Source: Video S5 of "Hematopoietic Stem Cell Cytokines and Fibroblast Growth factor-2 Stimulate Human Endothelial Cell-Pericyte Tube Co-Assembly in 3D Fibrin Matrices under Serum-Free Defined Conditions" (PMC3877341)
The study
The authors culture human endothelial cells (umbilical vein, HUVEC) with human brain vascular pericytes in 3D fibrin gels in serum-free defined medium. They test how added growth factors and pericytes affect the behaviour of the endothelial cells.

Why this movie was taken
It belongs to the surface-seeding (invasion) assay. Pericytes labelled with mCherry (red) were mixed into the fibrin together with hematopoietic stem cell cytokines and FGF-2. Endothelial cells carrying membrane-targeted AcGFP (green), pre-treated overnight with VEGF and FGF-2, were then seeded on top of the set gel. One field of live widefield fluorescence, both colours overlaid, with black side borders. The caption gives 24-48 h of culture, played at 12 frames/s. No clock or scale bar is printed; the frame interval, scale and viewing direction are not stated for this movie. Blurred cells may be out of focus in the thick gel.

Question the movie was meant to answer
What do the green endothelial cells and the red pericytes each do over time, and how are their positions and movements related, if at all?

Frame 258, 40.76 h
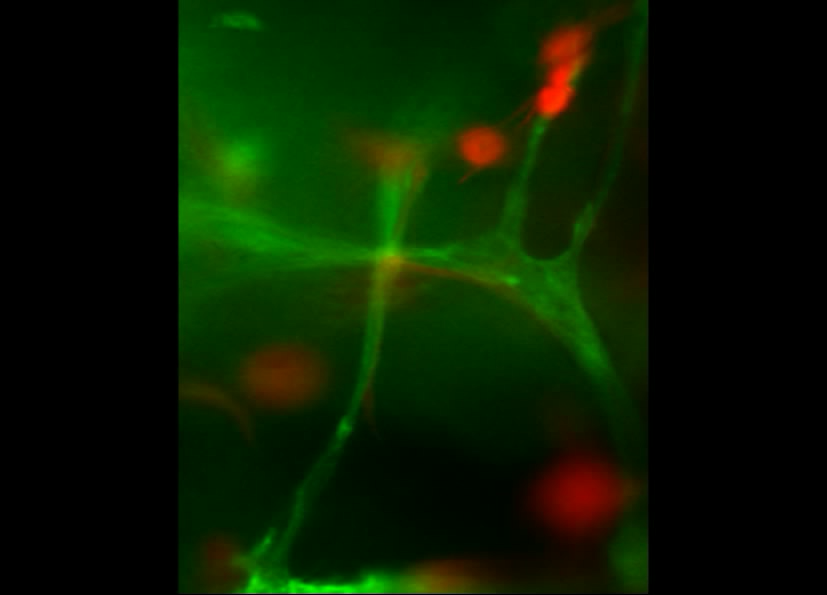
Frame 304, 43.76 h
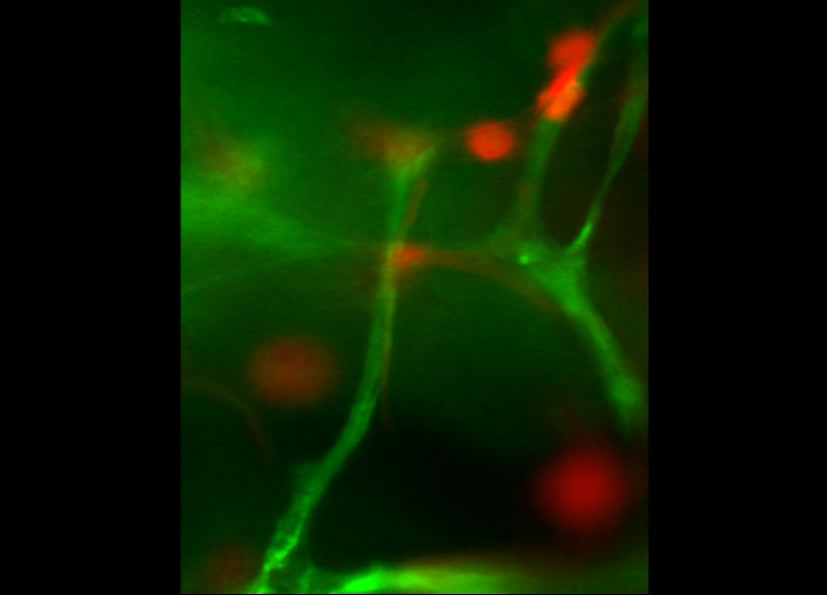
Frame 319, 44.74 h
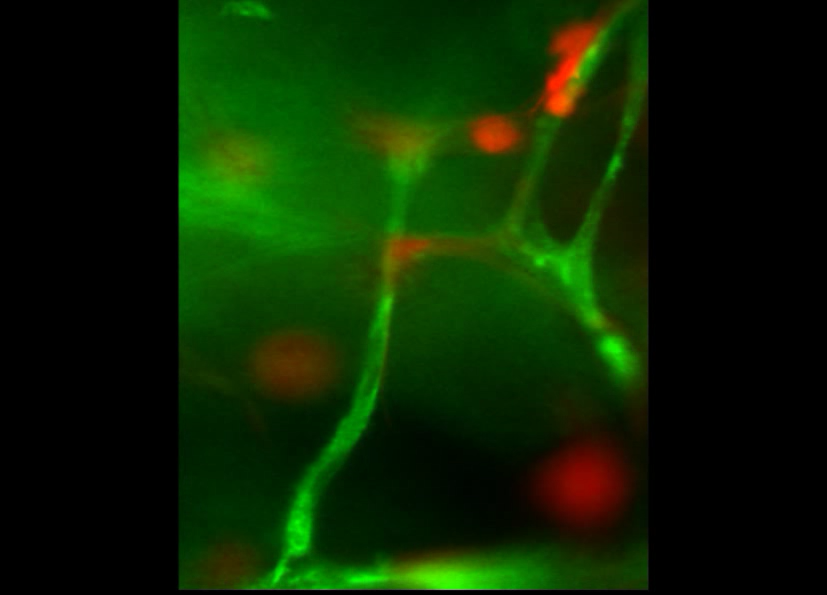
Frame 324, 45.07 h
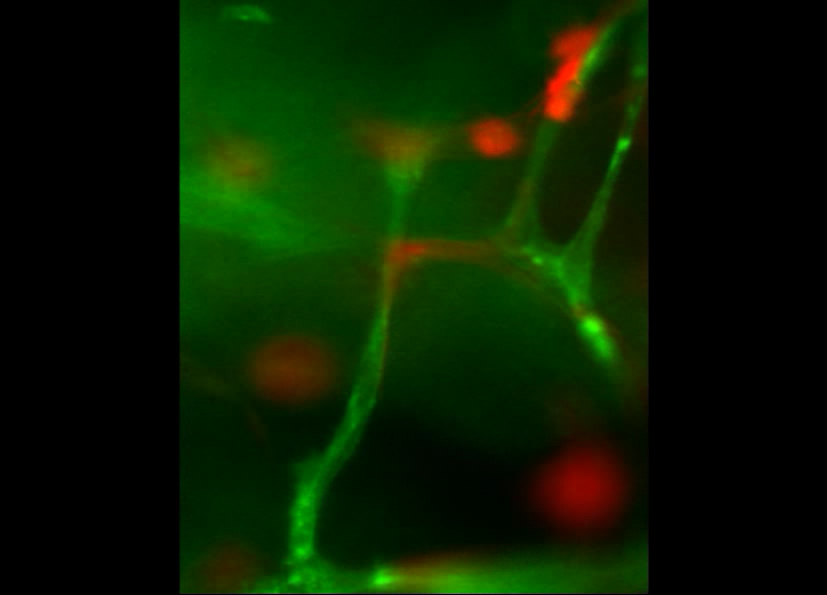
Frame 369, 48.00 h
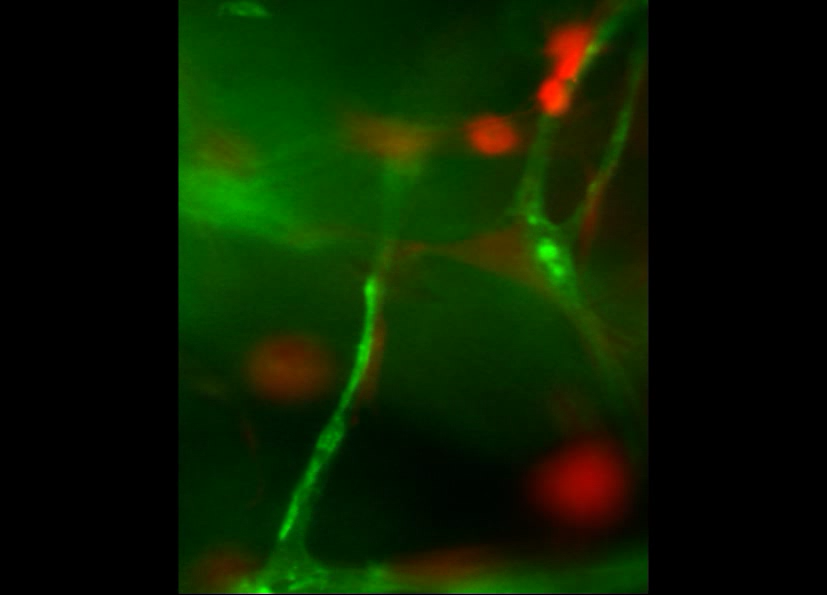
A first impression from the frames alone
Whole pericyte bodies start moving when endothelial rears withdraw, about 11 h after a pericyte process first reached the track. Seen: the spindly pericyte's process reaches the first stalk by about 32.35 h, yet its body leaves its site only from about 43 h. The trunk pericyte and the two parts of the crossing mass then shift between about 44.5 and 48 h. In the same window the trunk's endothelial rear retracts, the bridge loses most of its AcGFP, and the leader on the oblique branch releases its rear. Inference: laying down a process and moving a body may be two separate steps, with the second gated by endothelium vacating space, loss of endothelial adhesion, or a change in track stiffness or ligand. A simple 'endothelium secretes, pericyte follows' model does not predict such a long pause followed by near-synchronous moves. This is one field, so coincidence is possible.

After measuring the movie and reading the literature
Pericyte bodies move late, near withdrawing endothelial tails
In one 24-hour movie of blood-vessel cells growing in a gel, supporting cells (pericytes) stretched thin arms along the new vessels and moved their bodies only hours later, after three of the six clear fadings of vessel-cell signal beside them but not after the other three, so a link is possible but a trigger is not shown.

The trigger idea is untested: there are no nuclear labels, no ablation or inhibitor, and one field. What the pixels support is narrower.

Pericytes here extend processes long before their bulk moves, in 3 of 3 scorable moves. The spindly pericyte's process meets the crossing mass by 30-32 h, but red leaves its connecting segment only between 44.15 and 44.54 h. Part of the crossing mass then goes down the first shaft (centroid y 304 to 346, 44.9-47.9 h) and part along the bridge (peak x 418 to 496, 45.9-47.9 h). These three share one crossing and may not be separate cells. A fourth pericyte climbs the trunk from about 44.4 h, but its start is unseen. Pericytes were not idle before: processes grew along shaft and bridge between 33 and 42 h.

Endothelial thinning does precede the late moves. Stalk green falls from 41 h, shaft green from 44 h, and bridge green from 39 to 5 by 45 h, each followed by a body move within about 2 h. But scored over the movie only 3 of 6 falls are followed; the three at 35-39.5 h are not, although a background fall at that time makes them weaker negatives.

The geometry also fits poorly with pericytes filling emptied track. On the trunk, red lies ahead of the endothelial knob in frames 316-324, overlaps it at 327 and trails it at 330; another pericyte's limb ends there, so early red may be shared. On the shaft, endothelium returned from y 374 to 278 while red moved in.

In S6, the only other movie of this assay, one scorable pericyte repeats the order. Its arm starts at about frame 361 with track green high; its body disperses at about 505-553. Track green dipped to 37 at 409-433 and had partly recovered by then, while two earlier falls brought nothing. So S6 supports process first and is unclear on gating.

The best account is ordinary stepwise migration amid endothelial rearrangement. Local coupling, shared tension and some focus contribution remain open.

The source reports pericyte motility along tubes without this timing; Figures 9-12 were viewed and Figure 11 is this field. The nearest opened paper, PMC6770602, finds burst-like pericyte migration uncorrelated with endothelial movement. What is left is one small, suggestive timing case.

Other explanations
1. Local endothelial withdrawal permits body movement, about 0.2. For: 3 of 3 late falls followed by moves; S6 order compatible. Against: 3 of 6 falls overall not followed; trunk red is ahead of or overlapping the endothelial knob in 5 of 6 frames inspected, 316-327, with the limb caveat; shaft endothelium re-advances during the move; in S6, contacts on the large red mass come and go without displacement (by eye; viability unknown).

2. Common cause such as shared tension or a shared cue, about 0.15. For: clustered timing in connected cells. Against: no bulk gel shift, untouched blobs drift only about 15-20 px over 24 h. Tension not measurable.

3. Focus or overlay, about 0.1. For: the crossing mass starts blurred, widefield stacks depths, the trunk cell may enter from another plane. Against: sharp red bodies travel continuously; background is steady at 42-48 h.

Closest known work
Nearest, opened: PMC6770602, live mouse aortic rings in collagen. Pericytes migrate along sprouts in bursts, uncorrelated with endothelial cells. Same: stop-go movement on sprouts. Differs: no process-to-body delay or rear-withdrawal timing in the passages read. Its result speaks against gating.
Left as new: only the timing of process, endothelial rear and pericyte body in one human fibrin field.
PMC3877341 (source, opened): motility along tubes, no timing.
PMC6045577 (opened): live cornea, endothelial retraction during pruning; no pericyte body response in the passages read.
PMC4401649, PMC4401640, PMC9348820: not opened, search abstracts only.

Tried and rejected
Registration on the red cluster failed because the cluster itself changes; signals from it, including a spindly signal without a clear drop, were not used. The automatic spindly rear position in a check did not follow the rear (about 80-90 px throughout until 44.15 h); contrast and kymographs were used instead. The first shaft path was offset and redrawn. S2/S3 tracking: 59 of 292 and 52 of 301 long tracks moved over 40 px, 12 and 13 with median local green above 100; tracks unchecked, so not used for gating. S6 centroid and 'xmax' in a check were contaminated by a neighbour; repeated in a tight box, which corrected my first reading that the S6 track simply stayed green. No formal coincidence test: too few, linked events.

